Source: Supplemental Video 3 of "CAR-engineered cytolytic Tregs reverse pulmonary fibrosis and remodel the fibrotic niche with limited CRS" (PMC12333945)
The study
The authors engineer mouse CD8+CD25+ cytotoxic effector regulatory T cells (cTregs) to carry FoxP3 and a chimeric antigen receptor (CAR) against FAP1, a surface protein of activated lung fibroblasts, and test these CAR-cTregs in culture and in mice with bleomycin-induced lung fibrosis.

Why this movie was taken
It is one of three coculture movies with CAR-cTregs (Videos 1-3); Video 4 uses cTregs without the CAR. Green: GFP expressed by primary mouse lung fibroblasts, activated with TGF-β1 (aFibs). Red: CAR-cTregs labelled with the dye DiD, added at about 5 per fibroblast. Single panel, live, high-content fluorescence microscope (Opera Phenix Plus), 63x lens. The white arrow was added by the authors; the legend says it marks a GFP-expressing aFib. Scale bar 50 µm. The legend says imaging lasted 6 h; the methods are less clear on this, no clock is printed, and the frame interval is not given. Some frames in the file are repeats.

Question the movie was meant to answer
How do the CAR-cTregs and the fibroblasts behave towards each other, and does the state of the fibroblasts change over time?

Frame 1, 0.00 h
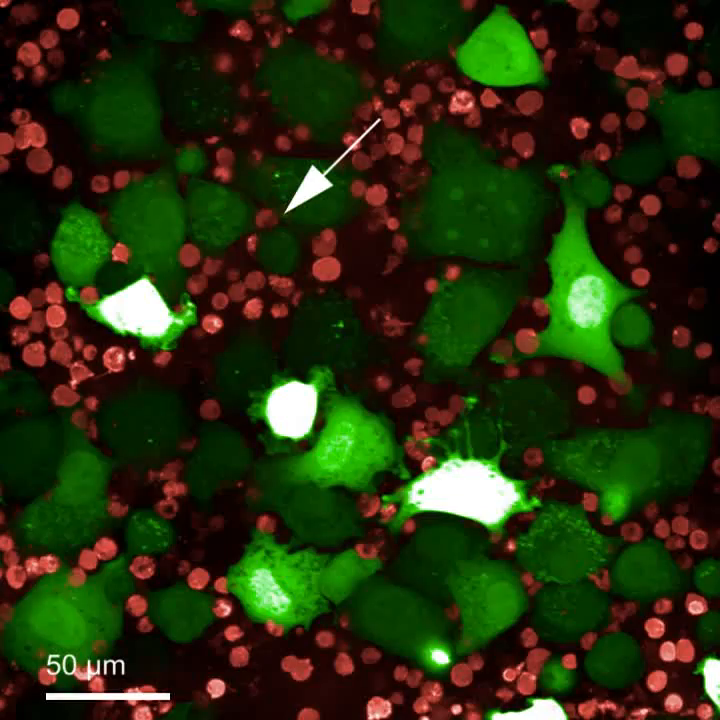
This coculture pairs TGF-β1-activated lung fibroblasts with T cells built to recognise them. Activated fibroblasts normally spread, adhere and pull on their matrix, and they carry FAP1 on their surface. A CAR-cTreg that binds FAP1 should stop, form a synapse and signal through its CAR. In other CAR CD8+ cells this releases perforin and granzymes that kill the target, whereas FoxP3 could add suppressive functions, so the experiment asks whether contact leads to killing, quieting or neither. GFP fills the fibroblast interior, so its sudden loss would suggest a leaking membrane; it does not itself report FAP1 or activation.

At the start most fibroblasts are intact: they are broad, often 30-50 µm across, and retain GFP, with nuclei visible in several. Their GFP levels differ widely, probably through unequal expression and cell thickness. A few very bright cells are compact or trail thin processes that look like retraction fibres, so some may already be contracting or stressed, though a single frame cannot show why. The CAR-cTregs, about 8-10 µm and mostly round, crowd the gaps, and some touch fibroblast edges, including around the small, dim fibroblast near the arrow. Touching at this density is not yet evidence of CAR engagement.

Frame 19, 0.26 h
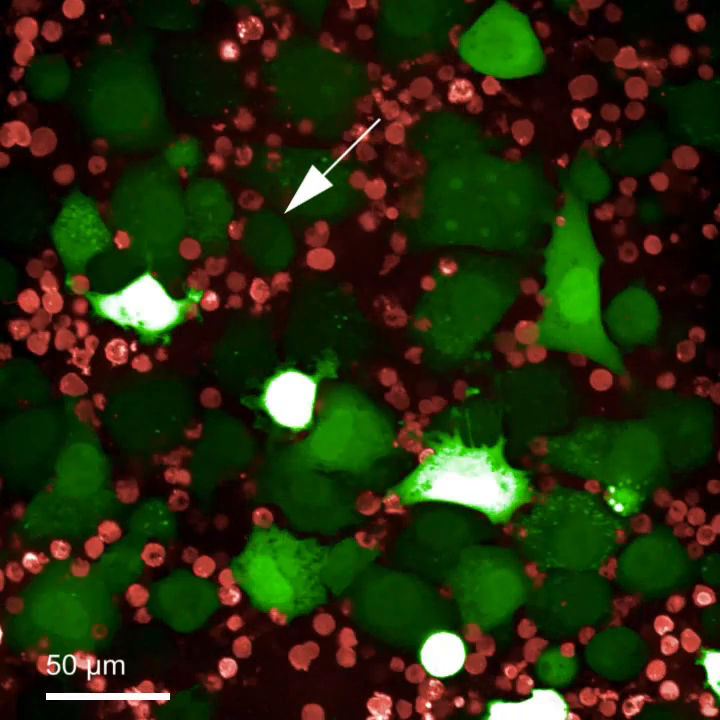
Most fibroblasts keep both their place and their GFP, so early contact has not caused widespread membrane failure. The exception is the largest lower-left fibroblast, bordered by CAR-cTregs: it keeps its broad footprint but loses about a third of its GFP, while the oval cell beside it does not dim at all. A focus shift may explain why several bright cells lose fine texture, but not this difference; thinning or early leakage could. The change comes as a single step, so its speed is unknown.

A few cells are remodelling their attachments: the spindle-shaped fibroblast has lost much of its narrow upper extension and a lower side process, and the very bright spread cell shows fewer, fainter retraction fibres, consistent with detachment or contraction. At the lower edge of the group, an intensely GFP-filled sphere about 18 µm across replaces a small bright spot. It may be a fibroblast that rounded up there or a loose cell that settled; its retained GFP argues against a large membrane leak.

The arrowed fibroblast looks broader, so it shows no sign of collapse. Many CAR-cTregs stay near the same fibroblasts while others relocate, but neither behaviour yet demonstrates CAR engagement or killing.

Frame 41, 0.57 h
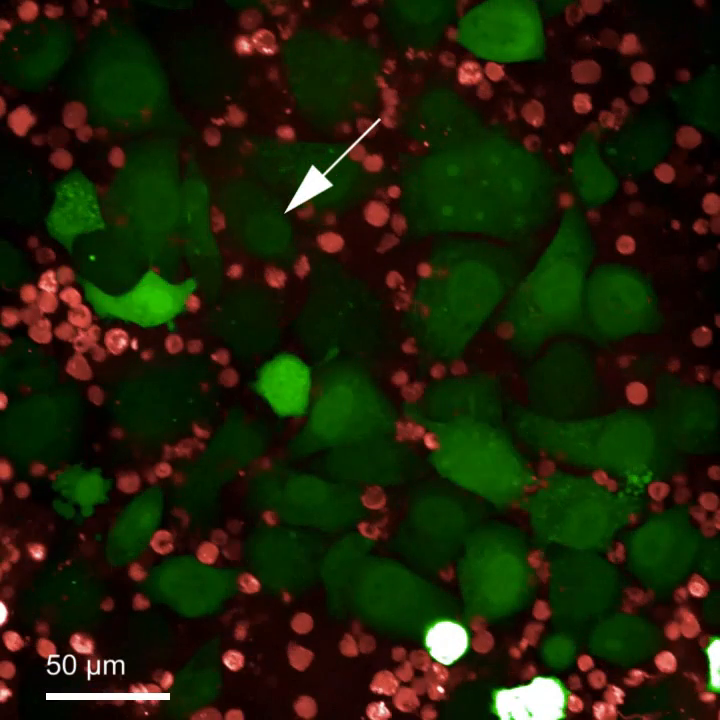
The largest lower-left fibroblast loses nearly all its remaining GFP, from nucleus and cytoplasm alike, falling to about a sixth of its starting level within roughly 17 minutes while its outline stays broad. The oval fibroblast beside it keeps a constant GFP level, so bleaching and focus explain this poorly; a leaking membrane fits best. CAR-cTregs lie along its edge, but no synapse or lytic release is visible, so the cause is unproven.

Other bright cells dim more gradually. The very bright spread cell falls toward its neighbours' level, drops its retraction fibres and becomes a smooth oval; the compact and cup-shaped bright cells dim too. Thinning as cells spread, partial leakage and bleaching could all contribute.

A second lower-left fibroblast shrinks into a small, scalloped body but keeps its GFP, resembling the contraction and blebbing of apoptosis; its cause is unseen. Conversely, the rounded cell beside the spindle-shaped fibroblast spreads, and the spindle cell itself broadens, so damage is not general. The arrowed fibroblast stays dim and uncollapsed. A few CAR-cTregs keep touching the dimming spread cell, compatible with stable CAR binding.

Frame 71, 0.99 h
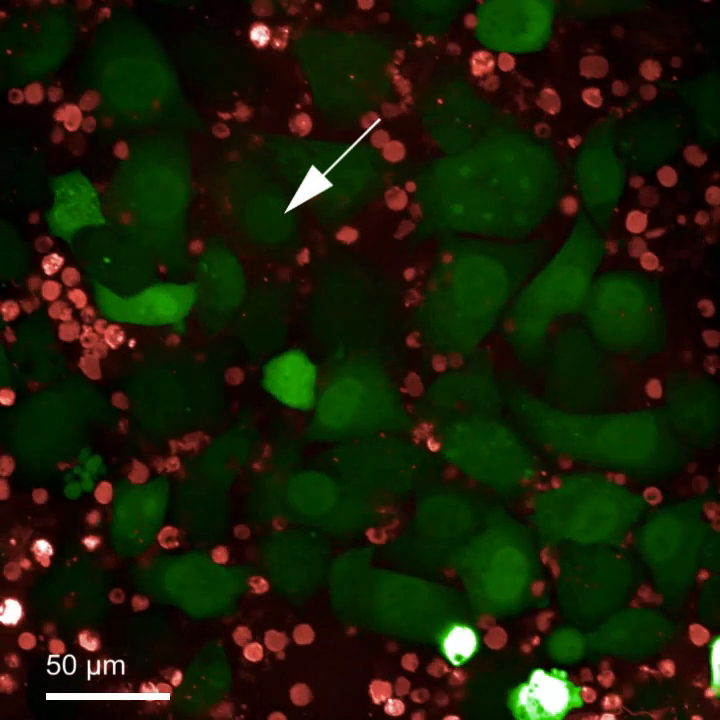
The lower-left fibroblast is now breaking up, which strengthens the apoptosis reading: its scalloped body shrinks, becomes an irregular lobed chain, and ends as a cluster of small rounded pieces. These look like apoptotic bodies and still hold GFP, so their membranes are mostly sealed, unlike in abrupt lysis. A CAR-cTreg lies beside the fragments late on, but blebbing had begun earlier, so this contact cannot be named as the cause. Granzyme-driven caspase activation would fit; so would spontaneous death.

Near the lower edge, the intensely GFP-filled sphere shrinks to about 15 µm and gains dark vacuole-like inclusions, while its larger neighbour shows a bumpy margin, probably stressed or dying too.

Death remains local. The formerly bright spread cell dims sharply again but stays broad, consistent with flattening or partial leakage. Other fibroblasts lengthen or broaden, and the arrowed one is fainter without visible blebbing. CAR-cTregs remain clustered beside the cup-shaped fibroblast, which dims and loses its pointed corners without fragmenting, so sustained proximity has not meant rapid killing.

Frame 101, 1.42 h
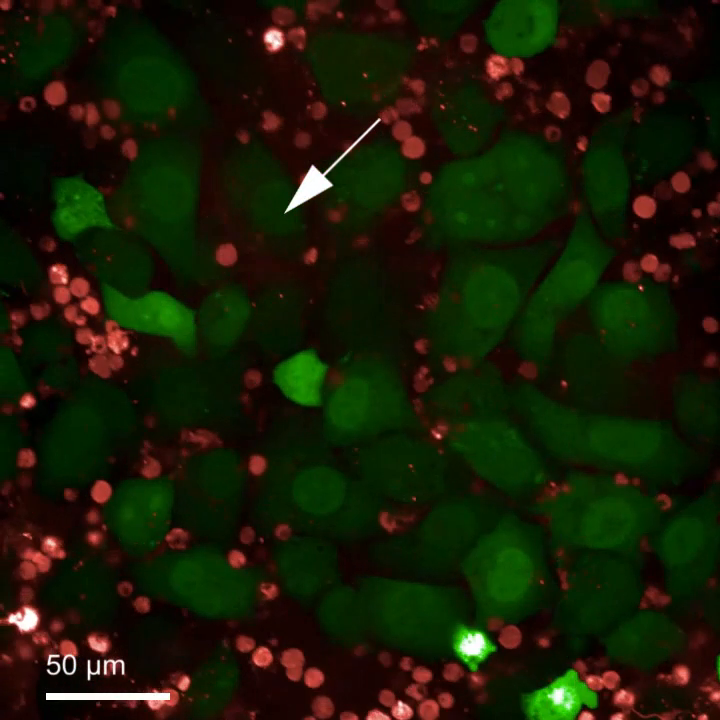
The dead lower-left fibroblast is being cleared or is losing its last membrane integrity: its GFP-filled fragments shrink to a smaller cluster, then vanish in one step. A CAR-cTreg remains beside the site, but no GFP appears inside it or in the neighbouring fibroblasts, so engulfment is unproven; late lysis or drifting away would look the same.

Near the lower edge, the vacuolated sphere shrinks and becomes ragged, while its larger, bumpy neighbour loses much of its intense GFP and ends as a lobed body with a small bright core. This fits advanced death with leakage, although losing height would also dim it.

Most fibroblasts remain attached and are changing shape. The cup-shaped one straightens into a wedge despite the persistent CAR-cTreg cluster, and the one beside the vanished fragments broadens. The arrowed fibroblast stays dim but whole, now more clearly separated from its neighbour, possibly by retraction. Death still looks selective, and its link to CAR contact remains unproven.

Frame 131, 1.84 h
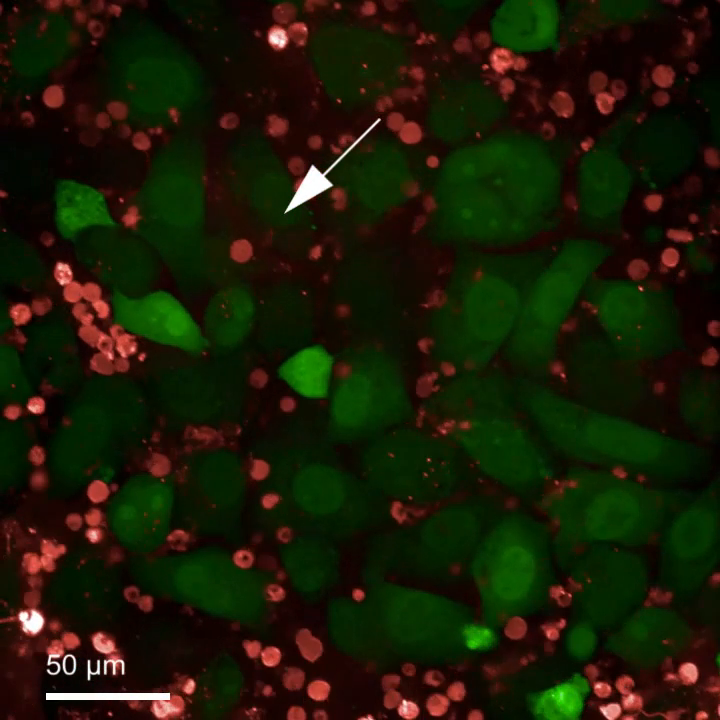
The two dying fibroblasts near the lower edge now lose much of their remaining GFP: over this interval the vacuolated sphere's total falls by about two thirds and its lobed neighbour's by nearly half. Because cells beside them barely dim, bleaching is unlikely to explain this. Secondary necrosis, when an uncleared apoptotic cell leaks, fits, though shedding of fragments would also remove GFP. The sphere drops mostly in one step to a small, unsaturated lump.

Small GFP-filled pieces reappear at the spot where the dead lower-left fibroblast's fragments had vanished. They are probably some of the same fragments, so these were at least partly hidden or displaced rather than cleared. A CAR-cTreg still sits beside them, but no GFP is seen inside it.

A round CAR-cTreg lingers close to the dim, still-whole fibroblast near the arrow, shifting only a few micrometres over three steps. This is more like a settled cell than a scanning one, though it does not prove CAR binding.

Most fibroblasts survive and reshape: the spindle cell becomes a broad band, and the wedge beside the CAR-cTreg cluster stays bright. DiD specks gather over one central fibroblast, possibly T-cell membrane or debris stuck to it or taken up.

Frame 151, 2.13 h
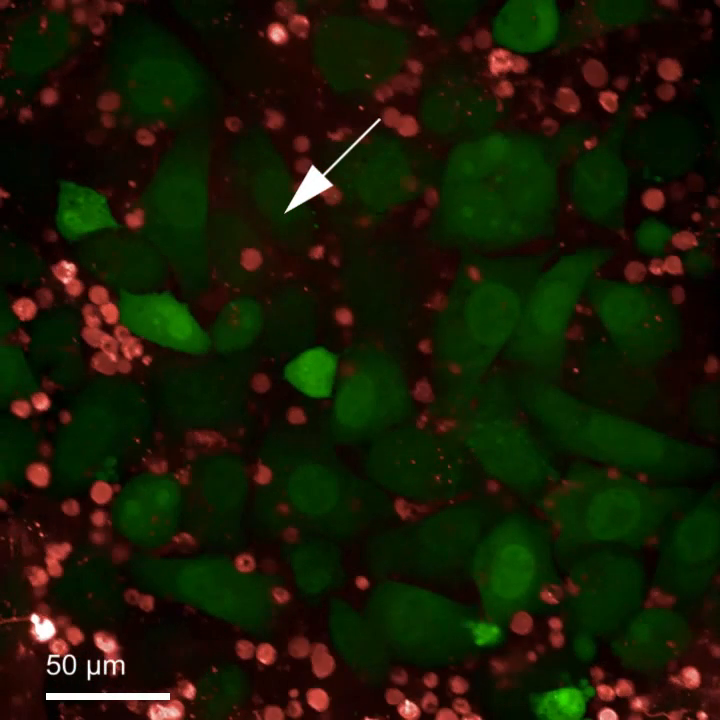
The first diffuse DiD now appears on a fibroblast-sized area below the arrow: a faint patch beside the oval cell next to the wedge, within about 15 µm of the round CAR-cTreg that has lingered there since 1.42 h. A dim GFP-positive nucleus becomes visible next to that T cell, so a thin, weakly expressing fibroblast probably lies under or beside it. Contact therefore comes before the dye here, although order alone does not show that this T cell supplied it.

Most fibroblasts remain alive and mechanically active. The band-shaped former spindle cell bends and narrows at one end, two overlapping cells near the lower edge pull apart to leave a cleft, and the wedge develops a finely spiked margin, probably through actin-driven protrusion and retraction. The CAR-cTreg cluster still borders the wedge, which shows no collapse.

The larger dying body at the lower edge carries small GFP-filled blebs, so some of its membrane remains sealed, while a small round body nearby dims and shrinks. At the right, a faint GFP spot becomes a sphere about 14 µm across beside several CAR-cTregs; it could be a rounding cell or one drifting into focus. The lower-left fragments are still visible.

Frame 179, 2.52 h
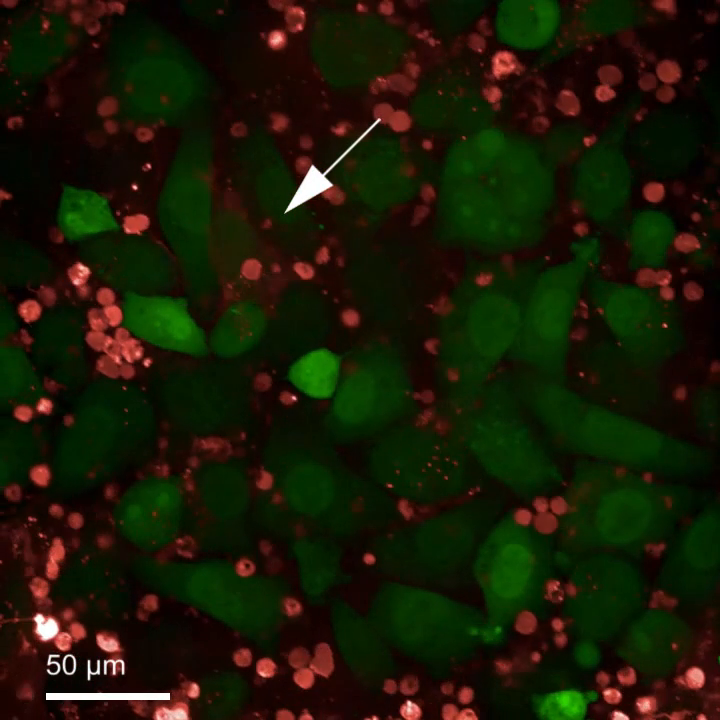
A weakly GFP-positive fibroblast just below the arrow tip begins to take on DiD: a faint haze spreads from the first patch into a broad, flat cell shape. The haze is weaker over the oval GFP-filled nucleus, so the dye is in membranes around it. The round CAR-cTreg already settled there sits at the edge of the nucleus, now almost stationary and still as bright as before. Membrane exchange across that contact would fit, although free dye, vesicles or T-cell debris could do the same, and none of these would prove CAR signalling.

Specks of DiD also brighten and multiply over the central fibroblast, and others gather over the oval cell beside the wedge, with no visible collapse of either.

The wedge smooths its spiked margin, probably as actin protrusions withdraw, and stays bright beside the lasting CAR-cTreg cluster. The curved fibroblast at the right draws in its tapered end, leaving a small GFP-filled lump at the tip. A small CAR-cTreg group appears against another intact fibroblast, too recently to judge its effect.

Death stays local: the small bright body near the lower edge breaks into tiny pieces, and its larger neighbour loses most of its blebs. The lower-left fragments disappear again, by clearance, drift or a focus change.

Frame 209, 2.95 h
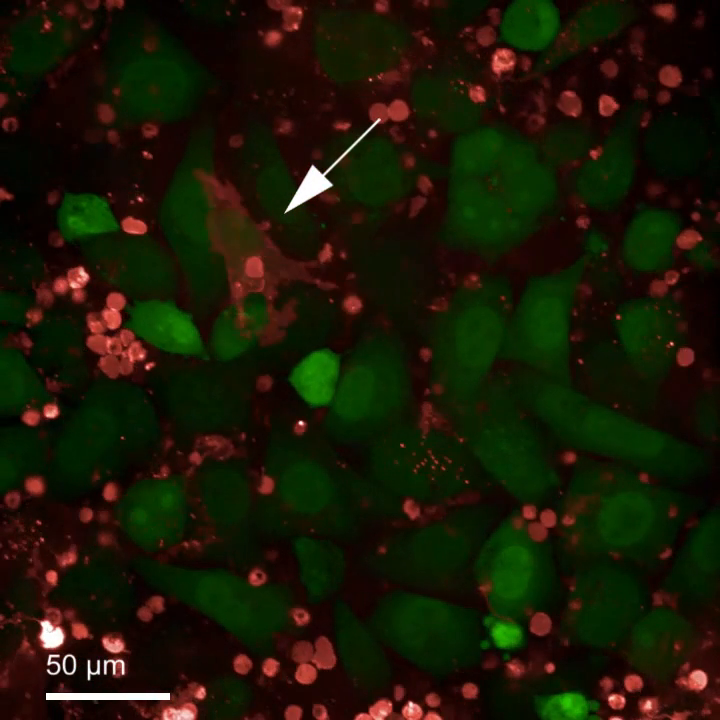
The fibroblast just below the arrow tip is acquiring DiD across its whole spread body: the labelled area grows nearly fourfold, to about 1,460 µm², within about 25 minutes, outlining a flat cell with ragged, branched processes far larger than a T cell. DiD dissolves in membranes and still spares the GFP-filled nucleus, so this suggests broad transfer of T-cell lipid, by contact, vesicle uptake or even fusion. Related carbocyanine dyes also pass to unlabelled cells and mark dead ones [PMC10353338], so a dying cell taking up dye remains possible. The CAR-cTreg that settled there before the haze keeps its own DiD. The arrow most likely means this cell rather than the dim, whole one beside it, because arrowed cells in the two companion CAR-cTreg movies also become diffusely labelled.

The wedge beside the CAR-cTreg cluster begins to shrink, losing about a fifth of its area while its GFP level stays nearly steady; this is contraction rather than lysis.

Near the lower edge, a compact GFP-filled body with blebs replaces the tiny pieces, so their earlier "breakup" may have been partly drift or focus. Most other fibroblasts survive, and the small rounded cell at the right spreads.

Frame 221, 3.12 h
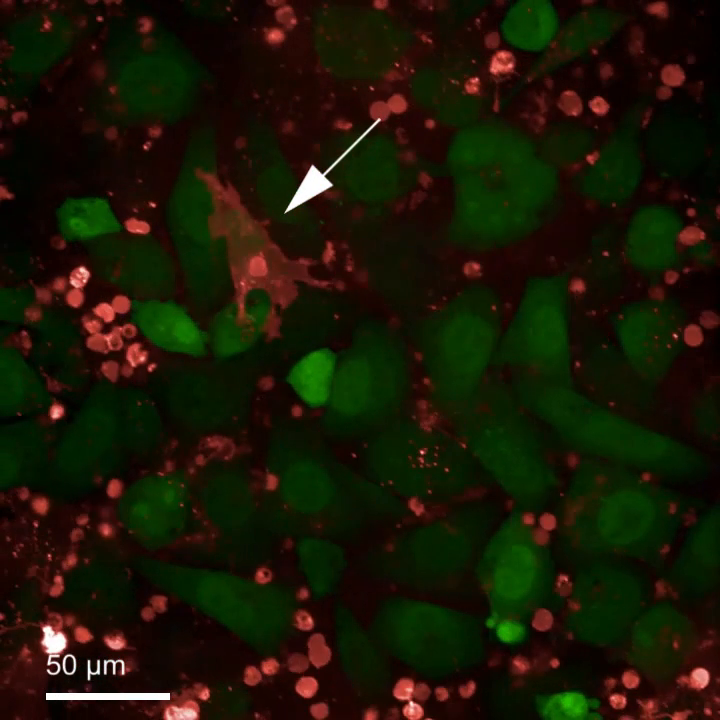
The DiD-filled fibroblast-shaped cell is now pulling in its edges as its label strengthens. Its lower lobe narrows into thin prongs and its side process becomes more sharply branched, the shape left when a spread cell retracts from points that still adhere. The body stays flat, with no blebs or fragments, and a CAR-cTreg remains on it with its own DiD. Continued lipid transfer into a contracting cell would fit, as would dye entering a dying one; concentration by shrinkage may add to the signal.

DiD specks over the central fibroblast draw from a scattered field into a tighter cluster. This favours uptake, because endosomes typically gather near the nucleus, although surface debris could also be swept together.

Near the lower edge, the blebbed body becomes a smaller, smoother sphere that is still intensely GFP-filled, so its membrane is not fully open. Elsewhere, the big fibroblast beyond the arrow indents on one side, and the wedge survives beside its slightly looser CAR-cTreg cluster.

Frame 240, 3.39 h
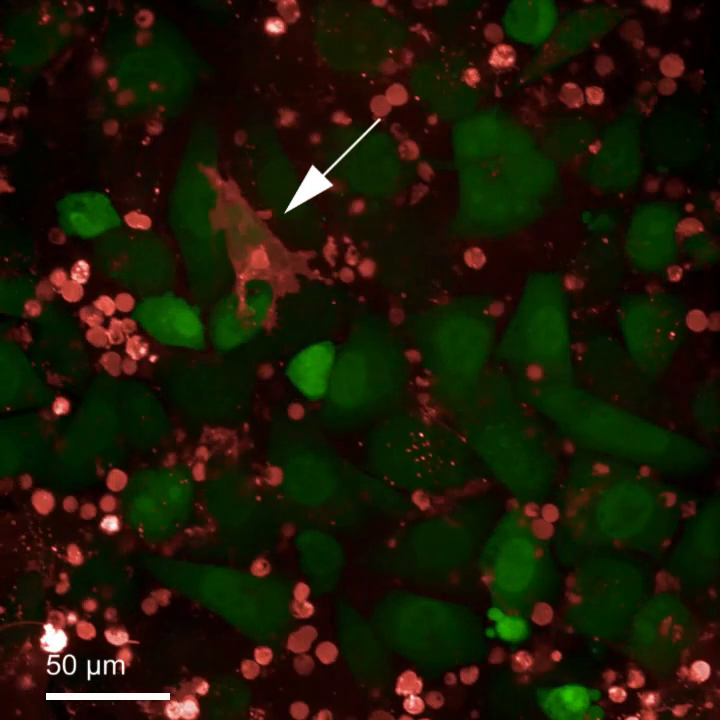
The DiD-filled cell keeps gaining label as it reshapes, without breaking up. Its median DiD rises by about a tenth in this step, much like the steps before; sharper focus may add to this, so dye transfer has not clearly levelled off. Its lower prongs thin around the neighbouring GFP-positive fibroblast, and its side process becomes shorter and more ragged. The round CAR-cTreg on it becomes an angular bright patch, consistent with flattening or membrane merging, though a different focal plane could also explain this.

Many round CAR-cTregs sharpen or appear across the field in one step. A focus shift toward the T-cell layer explains this better than sudden recruitment, so the extra cells by the side process and the lower-left rounded fibroblast do not show new engagement.

Near the lower edge, the small GFP-filled sphere has several blebs again, so its earlier smoothing was not lasting; dying-cell blebbing still fits. DiD specks over the central fibroblast stay discrete, as endosomes would. Most fibroblasts remain spread, and the wedge rounds its outline without shrinking further, keeping GFP beside its CAR-cTreg cluster.

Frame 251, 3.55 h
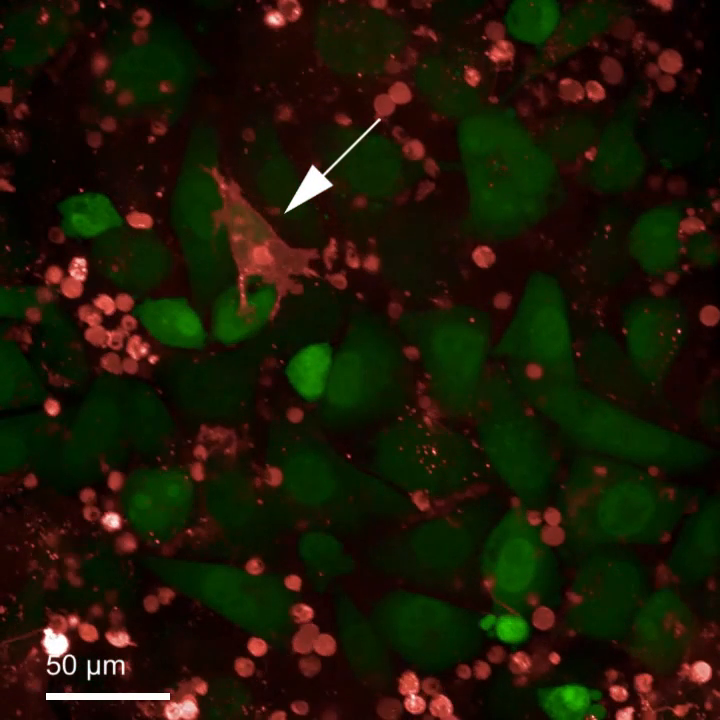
The DiD-filled cell keeps contracting at its margins without apoptotic fragmentation. Its lower prongs withdraw a little from the neighbouring GFP-positive fibroblast, and its side process draws into a smoother, blunter triangle. The round bright patch reappears on its body, with smaller DiD patches above it. This weakens the idea that the attached CAR-cTreg had merged with it, though it cannot rule out lipid transfer elsewhere.

A fibroblast at the right carries more discrete DiD specks while keeping its shape and GFP, consistent with debris or vesicle attachment or uptake without rapid killing.

CAR-cTreg contacts are not all stable: near the lower-left rounded fibroblast, a row of T cells rearranges into a small cluster in one step, while the fibroblast stays intact. By contrast, the cluster beside the wedge persists. The wedge sharpens its ends again but continues to shrink, now about 28 µm long, so it is still contracting beside that cluster; its GFP level is unchanged, and no cause can be seen. The lower-edge dying body has fewer blebs but retains GFP, so its membrane has not fully opened.

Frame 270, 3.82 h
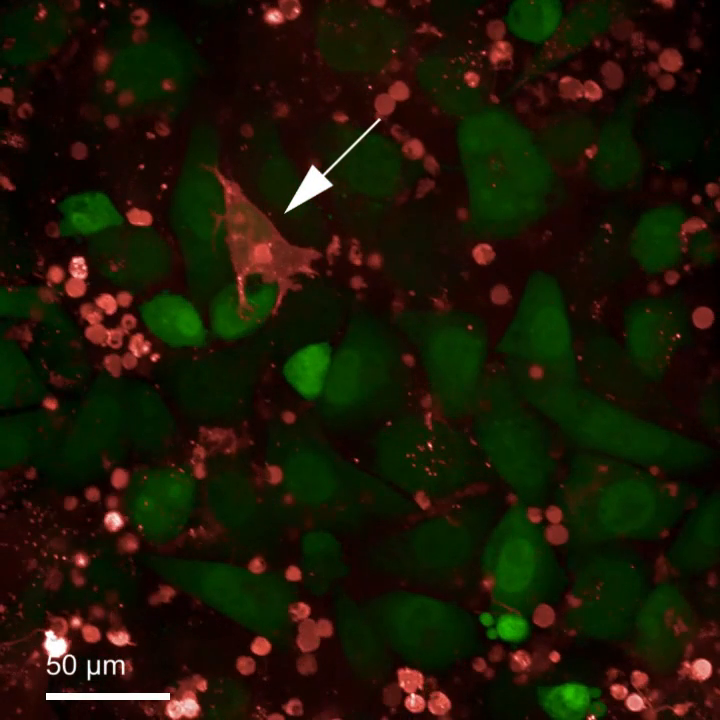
The DiD-filled cell is losing more of its grip on the substrate. Its margin alongside the tall GFP-positive fibroblast pulls inward and leaves fine spikes, while its upper end thins to a strand, both typical of retraction fibres held at remaining adhesions. The change comes in one step, so its speed is unknown. DiD does not clearly brighten and the lower prongs hold, so this looks like slow contraction after most of the dye has arrived. A CAR-cTreg-sized bright patch stays on the body, a lasting association, but cause and viability remain unresolved: there is still no blebbing or fragmentation.

The lower-left rounded fibroblast gains small DiD specks over its body and edge while keeping its GFP, probably membrane debris or vesicles sticking or being taken up, though refocusing could reveal them too. The wedge shortens one tip yet survives beside its CAR-cTreg cluster. The two lower-edge dying bodies still bleb and hold intense GFP, so late membrane rupture has not occurred.

